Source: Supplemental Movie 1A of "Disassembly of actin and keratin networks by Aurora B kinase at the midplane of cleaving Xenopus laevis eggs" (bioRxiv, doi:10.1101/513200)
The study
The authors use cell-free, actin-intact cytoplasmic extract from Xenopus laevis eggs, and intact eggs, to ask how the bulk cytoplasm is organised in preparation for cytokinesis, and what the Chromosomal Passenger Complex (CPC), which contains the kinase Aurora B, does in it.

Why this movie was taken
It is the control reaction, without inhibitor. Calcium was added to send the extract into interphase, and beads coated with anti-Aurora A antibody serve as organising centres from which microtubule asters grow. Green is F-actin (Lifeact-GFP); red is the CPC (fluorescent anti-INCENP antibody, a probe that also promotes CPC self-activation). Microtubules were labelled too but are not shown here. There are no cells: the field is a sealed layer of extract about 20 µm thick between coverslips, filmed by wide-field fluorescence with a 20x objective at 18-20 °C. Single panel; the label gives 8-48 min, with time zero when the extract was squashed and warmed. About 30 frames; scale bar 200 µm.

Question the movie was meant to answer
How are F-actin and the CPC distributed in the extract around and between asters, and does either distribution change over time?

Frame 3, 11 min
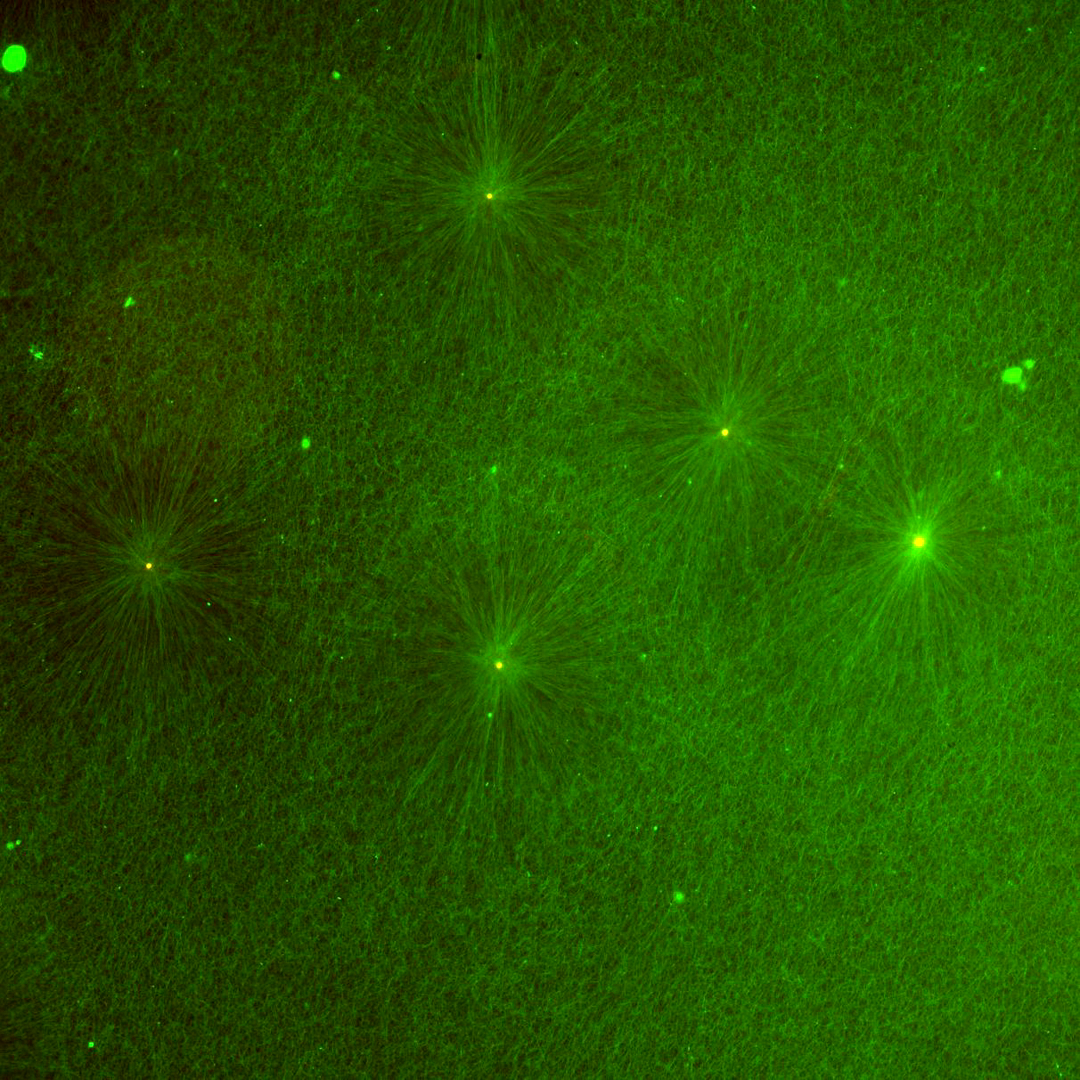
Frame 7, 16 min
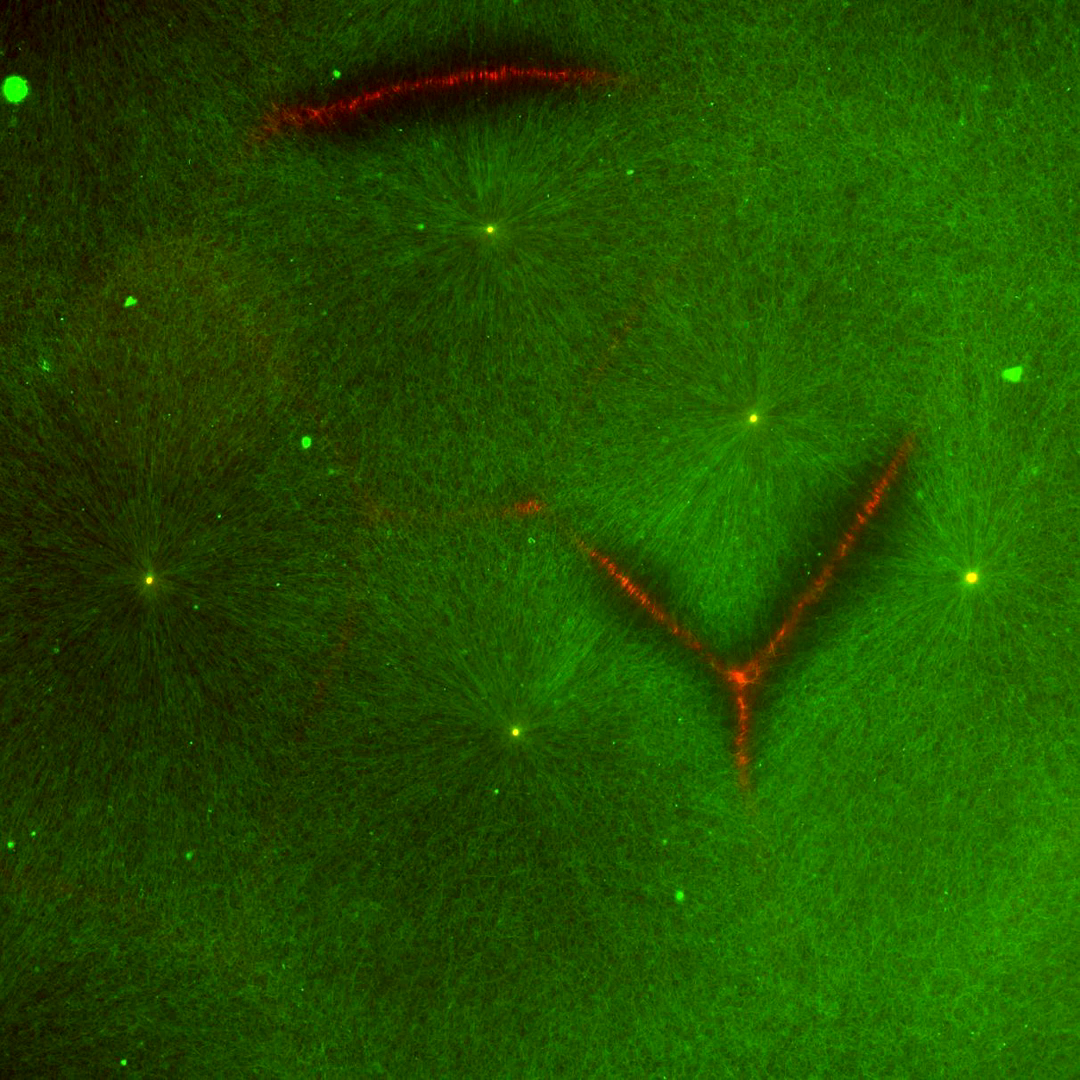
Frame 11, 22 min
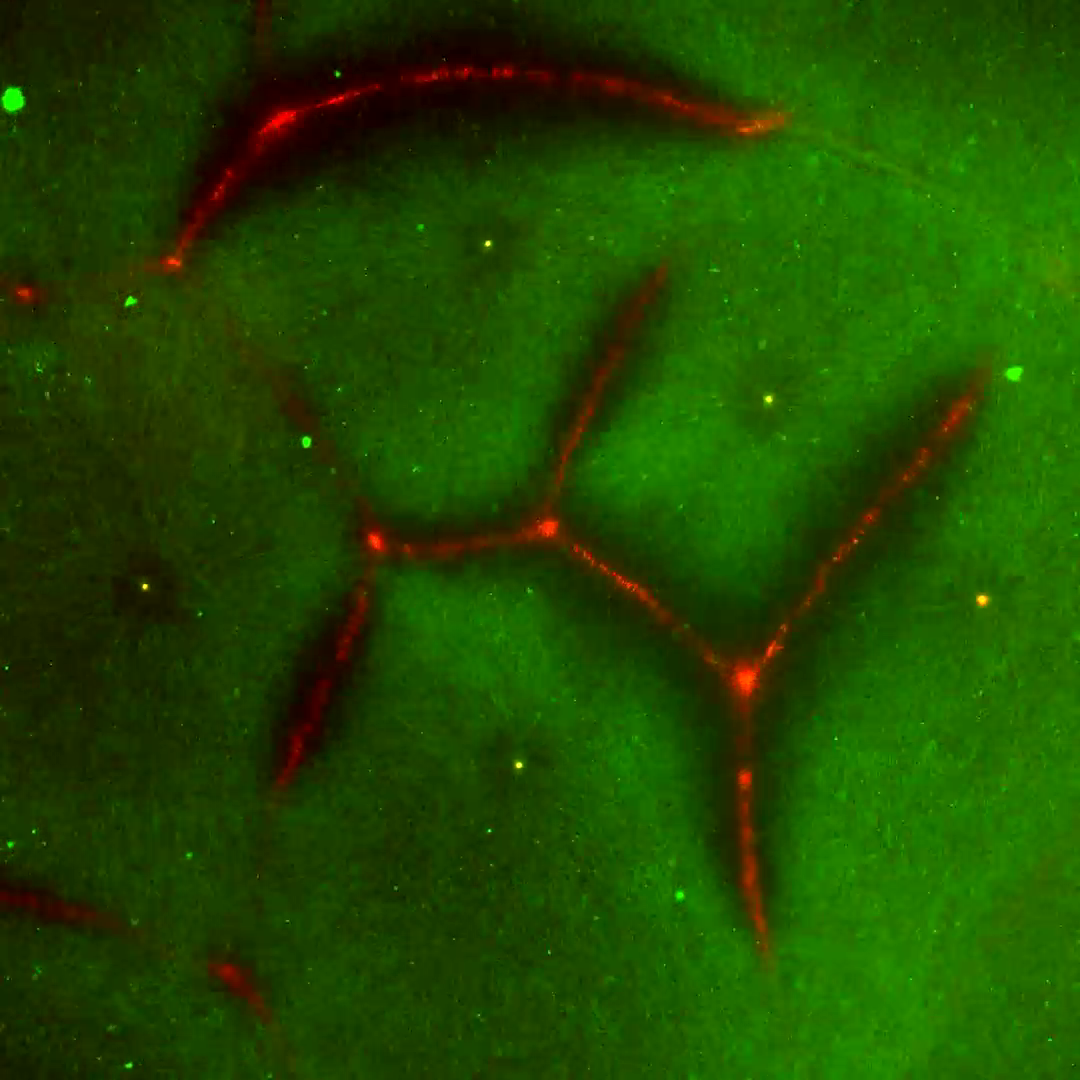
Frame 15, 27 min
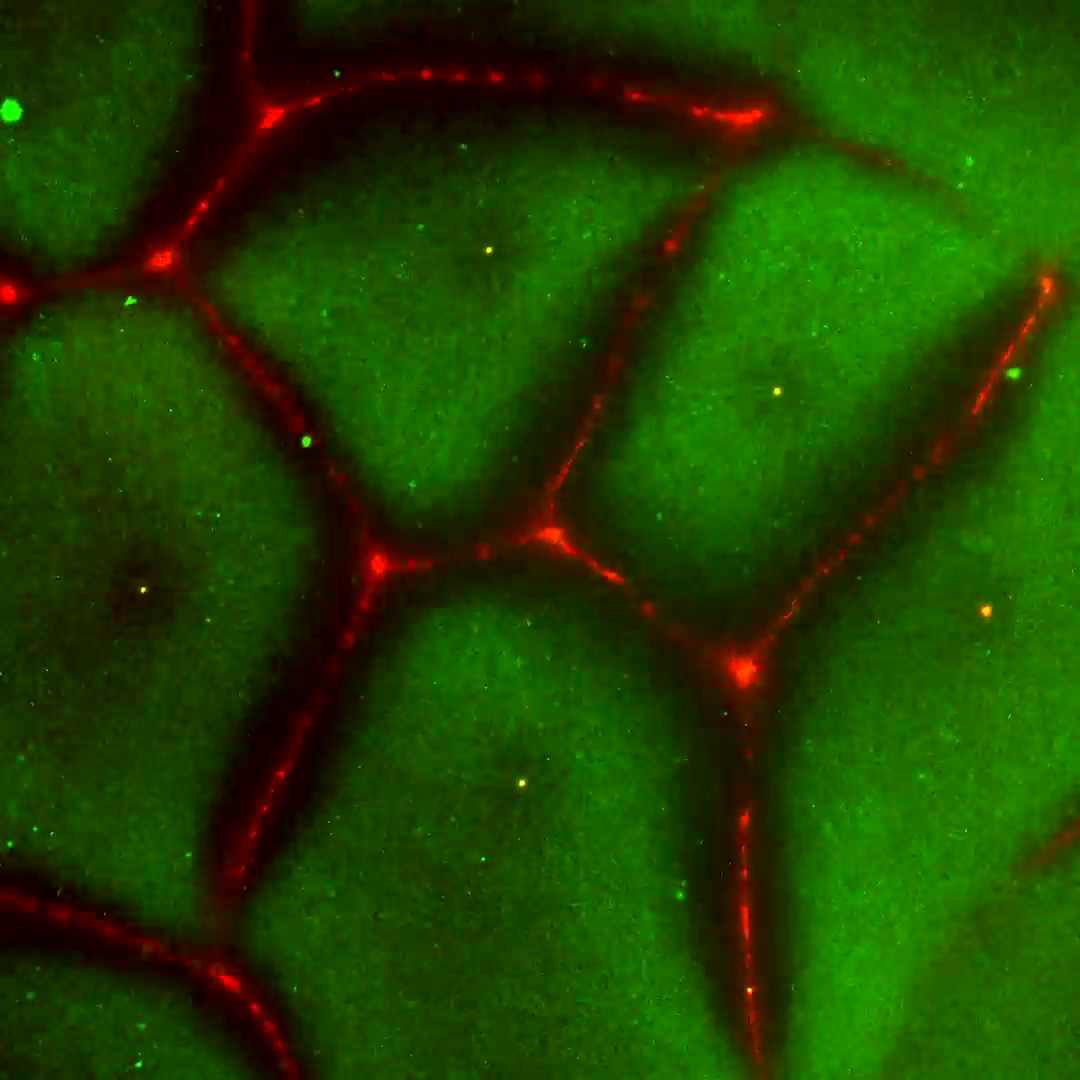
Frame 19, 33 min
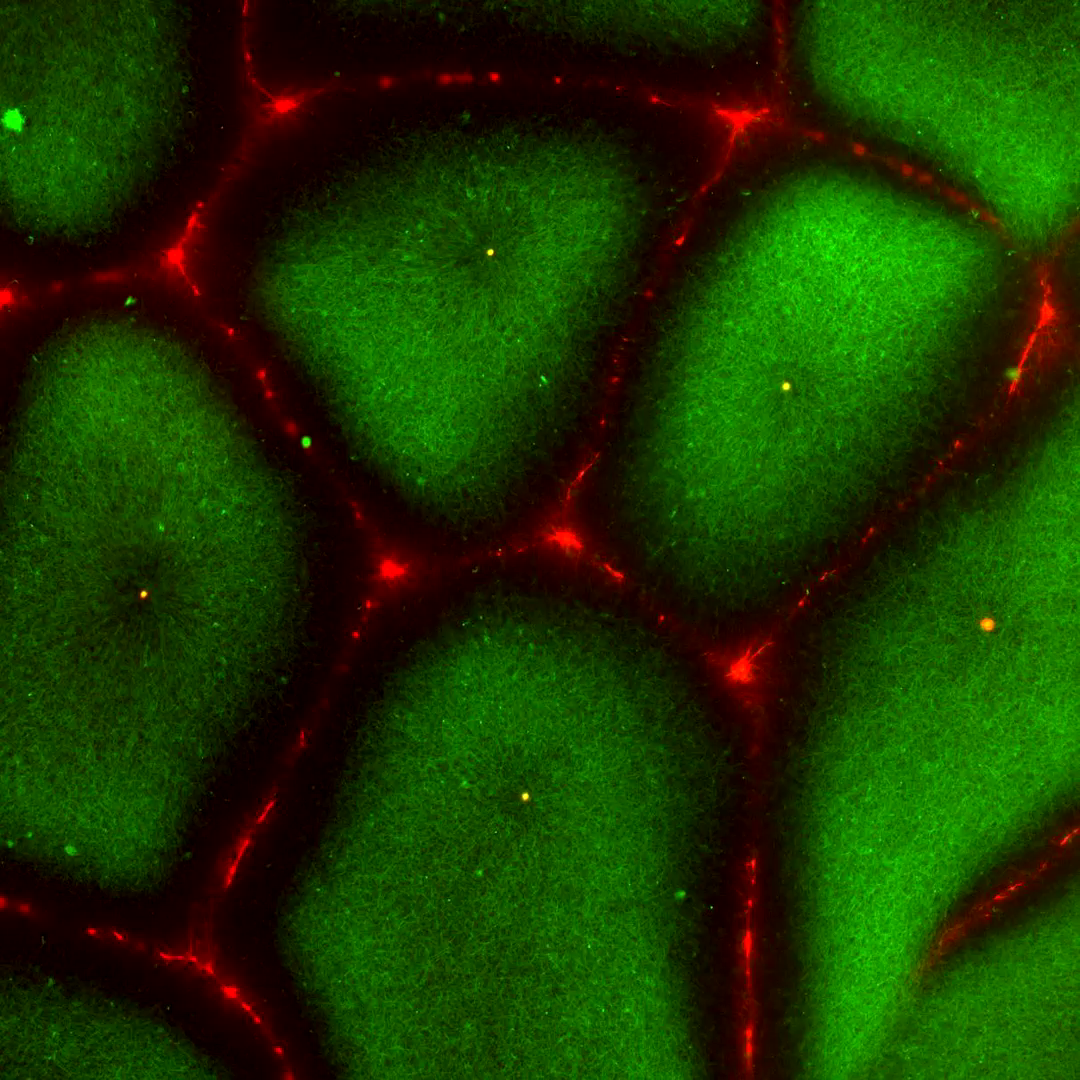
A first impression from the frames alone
CPC lines between asters each acquire a wide F-actin-free zone, so unbroken actin gel becomes isolated islands. Seen: the faint CPC line comes first. Once it is strong, F-actin disappears from a zone much wider than the line, about 65-110 µm during growth and 120-165 µm at the end. No strong line keeps its actin. Inference: a CPC-dependent signal acts beyond the CPC itself and softens or dissolves the actin network at the future division plane, where actin might have been expected to accumulate as it does in a cortical furrow. The gap far exceeds the bound CPC, and older and younger gaps approach similar widths, so the signal or the contraction has a limited reach. Causation cannot be settled from this control alone.

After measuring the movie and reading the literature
Actin clears around Aurora B lines between asters
In frog egg extract, a line of the Aurora B-containing complex forms where two microtubule asters meet, and the actin network around it then disappears over 100-200 micrometres; this is the main published result of the source paper.

What could not be shown comes first. None of the opened movies is a second control actin field, so I have no independent repeat; cause cannot be settled from them, because barasertib removes the CPC line along with kinase activity; and the order of CPC and actin is only partly resolved.

When two asters meet in this extract, the chromosomal passenger complex (CPC), which carries Aurora B, appears as a thin line, and the surrounding actin bundles vanish. This was so at 9 of 9 tracked boundaries and at the upper arc. In the parallel barasertib reaction, 0 of 3 bead pairs formed a line or cleared; actin stayed at 0.81-1.12 of its flanks, against 0.00 at 5 of 5 control pairs.

CPC passed a sensitive threshold first in 9 of 9. By a matched half-change criterion it leads in only 6 of 9; two are ties and one is slightly reversed, within frame spacing. 'CPC first or together' is what the data allow.

Final widths run from 115 to 212 µm, not 120-165, and boundaries of equal age differ (140 and 194 µm). Comet tails remain in the gap. Black clipping reaches 48.5% of green pixels, and a plausible offset adds 9-34 µm to a width, so late widening should not be read literally.

Does actin dissolve, or does the gel pull away? Motion favours dissolution as the larger part. Two of seven bead pairs never separated but opened gaps of 115 and 151 µm. Late mesh motion relative to beads is near zero where an imposed contraction was detected. Against this, in the zoom the mesh leaves the line at a third to two fifths of the edge's speed, and all five islands show slightly negative divergence late. A later study reports that myosin-II inhibition slows flows without affecting midplane depletion.

The claim is the title result of the source paper: clearing at every CPC-positive boundary in more than 100 fields, ~100 µm gaps, islands, the barasertib block, softening, and action at a distance from CPC beads. It is real and already published.

One leftover, not in the passages I read: width rises with organising-centre spacing (0.37-0.49 of it, r = 0.91, seven pairs sharing five asters). It argues against a single fixed reach, but is weaker earlier, comes from one field, and rests on display-processed images. A single seam also gained actin (1.15-1.28x) at 16-23 min before clearing. Raw profiles from the authors' many fields would test the first.

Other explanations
1. Actomyosin contraction or aster separation pulls the gel apart. For: 5/7 bead pairs separate by 19-126 µm; mesh moves away from the line in 1C; small negative divergence late. Against as sole cause: 2/7 pairs open gaps without separating; mesh slower than edge; a later study reports myosin-II inhibition leaves midplane actin depletion intact. About 0.1 as main cause, 0.8 as contributor.
2. Display or bleaching artefact. Against: clearing starts by 14 min, before clipping, follows CPC lines, absent in 2A. Under 0.02 for the gap; about 0.6 that it inflates late widths.
3. Aster contact or antiparallel microtubules without CPC. Against: authors' 45 CPC-negative boundaries did not clear, 3 appeared to. About 0.03.
4. One fixed signal reach sets the width (reader). Against: widths differ 1.8-fold and rise with bead spacing (r = 0.91, seven non-independent pairs). For: the authors' bead gradient is finite. About 0.25.

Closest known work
Nearest: the source preprint 10.1101/513200 (opened): same movie, same claim, with kinase inhibition and bead tests. Nothing in the reader's main claim is left as new.

PMC7759381 (opened, passages): same system; local F-actin loss at CPC-positive zones, F-actin co-moving with asters, proposed actomyosin contraction away from the low-actin zone. Differs: about aster movement.

PMC13640693 (opened, passages): Aurora B-dependent midplane fluidization in cycling extract, F-actin gap exceeding 100 µm, depletion between asters in live medaka; myosin-II inhibition slows flow without affecting midplane actin depletion. Differs: sister asters in cycling extract and embryos.

PMC12516129, PMC8490981, PMC8385403: search abstracts only, not opened; none describes this gap.

Left over: only the width-spacing relation, not found in the passages read.

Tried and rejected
Fixed-position profiles were off-centre and gave meaningless ratios; replaced by ridge tracking, which failed on the upper arc. An earlier statement that no boundary loses actin first was withdrawn: it held only for unequal thresholds. Mesh correlation in 1C before frame 14 was near its null and not used. Main-movie mesh tracking omits the dim edge, and a fixed background pattern could bias it toward zero; the imposed-contraction test warps that pattern too, so does not exclude this. The offset simulation misbehaved on one pair (top-left, frame 15: 61 to 35 µm). Bleaching could not be corrected: from about 25 min control islands brighten while the barasertib field darkens, so display processing differs or probe redistributes. The fifth movie (flow, DIC) did not bear on actin.

